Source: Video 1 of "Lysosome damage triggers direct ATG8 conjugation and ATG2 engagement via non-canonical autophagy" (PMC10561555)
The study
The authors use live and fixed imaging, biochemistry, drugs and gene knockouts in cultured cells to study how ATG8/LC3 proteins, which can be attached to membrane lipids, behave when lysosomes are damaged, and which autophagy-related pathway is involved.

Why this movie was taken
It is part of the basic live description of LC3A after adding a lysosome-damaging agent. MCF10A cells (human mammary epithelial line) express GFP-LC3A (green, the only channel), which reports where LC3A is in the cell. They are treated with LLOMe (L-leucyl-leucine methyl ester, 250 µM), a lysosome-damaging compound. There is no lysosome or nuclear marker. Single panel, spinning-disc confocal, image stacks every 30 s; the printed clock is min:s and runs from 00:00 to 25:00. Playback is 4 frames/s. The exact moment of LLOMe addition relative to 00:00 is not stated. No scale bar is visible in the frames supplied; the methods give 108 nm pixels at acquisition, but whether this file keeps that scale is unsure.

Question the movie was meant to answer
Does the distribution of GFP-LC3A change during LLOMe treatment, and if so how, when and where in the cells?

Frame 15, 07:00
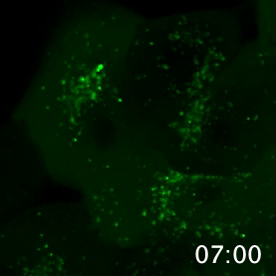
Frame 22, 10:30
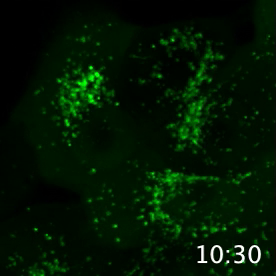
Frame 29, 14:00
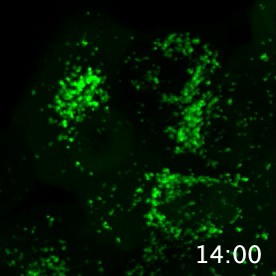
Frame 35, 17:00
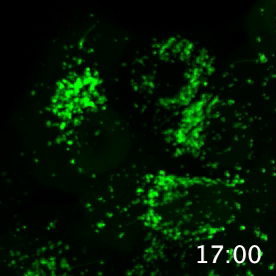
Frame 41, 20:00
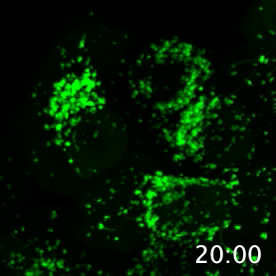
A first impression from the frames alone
LC3A-bearing membranes form tubules while LC3A loading is still rising. Frames: a punctum gains a tail at 08:00 that is still there at 10:30. More threads appear from 11:30 to 14:00 and lengthen by 17:00, while punctate signal is still climbing steeply. Established: injured lysosomes can extend tubules along microtubules after LLOMe, and ATG8s can be conjugated to single membranes. Inference: tubulation need not wait for a full coat, and a thread attached to a punctum suggests a continuous, deformable limiting membrane, which fits a lysosome better than a closed autophagosome. The movie raises whether LC3A helps to drive tubulation or only marks it. Caveat: tubules may exist earlier and become visible only once enough LC3A coats them.

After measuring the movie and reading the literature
Some LC3A spots grow tubules while loading
After lysosomes are injured, some LC3A-coated spots put out thin tubes while LC3A is still gathering across the cells (both of the 2 threads timed here), and the source paper already shows the same thing in a clearer example.

What could not be tested comes first. One green channel cannot show a tubule before LC3A reaches it, cannot identify the membrane, and cannot say whether LC3A drives or only marks tubules. My automated thread counts also failed, so nothing is claimed about frequency.

What is seen: when LLOMe injures lysosomes, GFP-LC3A leaves the cytosol and gathers on puncta, and some puncta grow threads before the gathering ends. This held for 2 of 2 threads timed. In the dim upper cell a punctum without a tail at 07:30 has one at 08:00, still attached at 10:30; contrast is about 10-20 levels over noise of about 0.8. Above the brightest cluster a thread is first faint at 12:30-13:00, reaches about 24 px at 17:00 and then shortens. Others near the right edge were not timed. Punctate signal was at 23% of its final value at 08:00, 51% at 12:00 and 81% at 17:00.

At single organelles the case is weaker. The second mother was already about 70-90% loaded when its thread appeared. The first was nearly flat around onset (22-33 levels, frames 13-23); it reads 51 by frame 29, but a second spot separates there, so identity is unsure. The clearest example of a weak punctum that tubulates and then brightens is Video 4.

Could the first thread have been there unseen? In the frames just before, inserted lines of 10-15 levels were recovered in 75-95% of trials, but 7-level lines in only 35-38%. A main stretch was probably absent; a fainter thread is not excluded.

Threads recur in the three other LLOMe movies viewed, and onset during loading in two of them (V3, V4). In one GPN movie puncta load but I saw no clear threads; the detector gave more hits there, not fewer, so this is only a lead.

The paper reports the essentials: tubules emanate from GFP-LC3A puncta, need microtubules, and form without ATG13. Fig. 2E shows a faint punctum forming a tubule at 8 min, both brightening later. The reader's lysosome inference fits the puncta, which are LAMP1-positive, but the threads lack LAMP1, which the reader had named as refuting. That does not exclude lysosomal origin: LRRK2-driven tubules from damaged lysosomes also lack lysosomal membrane markers. The finding is real and already in print.

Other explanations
1. Tubules existed before and only became visible with LC3A. For: the reporter cannot show a tubule without LC3A; inserted lines of 7 levels were recovered in only 35-38% of trials, and the far end of thread 1 is that faint. Against, only for the frames just before thread 1: its mother was at 22-25 levels, so the same thread-to-body ratio predicts about 15 levels mid-thread, and inserted lines of 10 and 15 levels were recovered in 75-80% and 90-95% of trials. About 30% for some tubules.
2. Motion smear or chance alignment. Against: attached and redrawn over many frames. Less than 5%.
3. Autophagosomal tubules. Against: they form in ATG13 KO cells. Less than 5%.
4. LRRK2-driven tubulation (LYTL) or ALR. Against: no decrease reported with MLi2, no increase with Vps34 inhibition. For: LYTL tubules also lack lysosomal membrane markers; in Fig. 2H the Vps34 inhibitor bar is in fact lower than control (about 0.7 against 1.35 tubules per cell, read by eye). About 10%.

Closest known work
PMC10561555 (source, opened): same reporter, drug, cells and timing. Same: tubules from weak puncta that later brighten (Fig. 2E). Left over: only the numbers for this movie's two threads.
PMC12459091 (opened, passages read): damaged lysosomes extend tubules negative for lysosomal membrane markers; differs in being LRRK2-driven.
PMC13086666 (opened, passages read): LC3-positive tubular structures in a CASM setting, citing the source; a different stimulus.
PMC11188082 and PMC7224388: seen as search results only. Bhattacharya et al. 2023 was not found; known here only through the source, which describes it as later and apparently needing canonical autophagy.

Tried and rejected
Three automated thread detectors gave no usable count, and none showed a rise specific to threads. The first gave 17 objects in frame 1 and fewer later. The second followed puncta density (V1 3 to about 80; V2 4 to about 150). The third found thread 1 at frames 17 and 19 but had no clear trend in V1 (2 at frame 3, 15 at 29, 6 at 51) and more hits in V2 than in V1; these were not checked one by one. So no thread frequency over time is claimed. The inserted-line test is used only as a visibility check. Gain change or bleaching as the cause of the rise was rejected. Chords were set by hand.

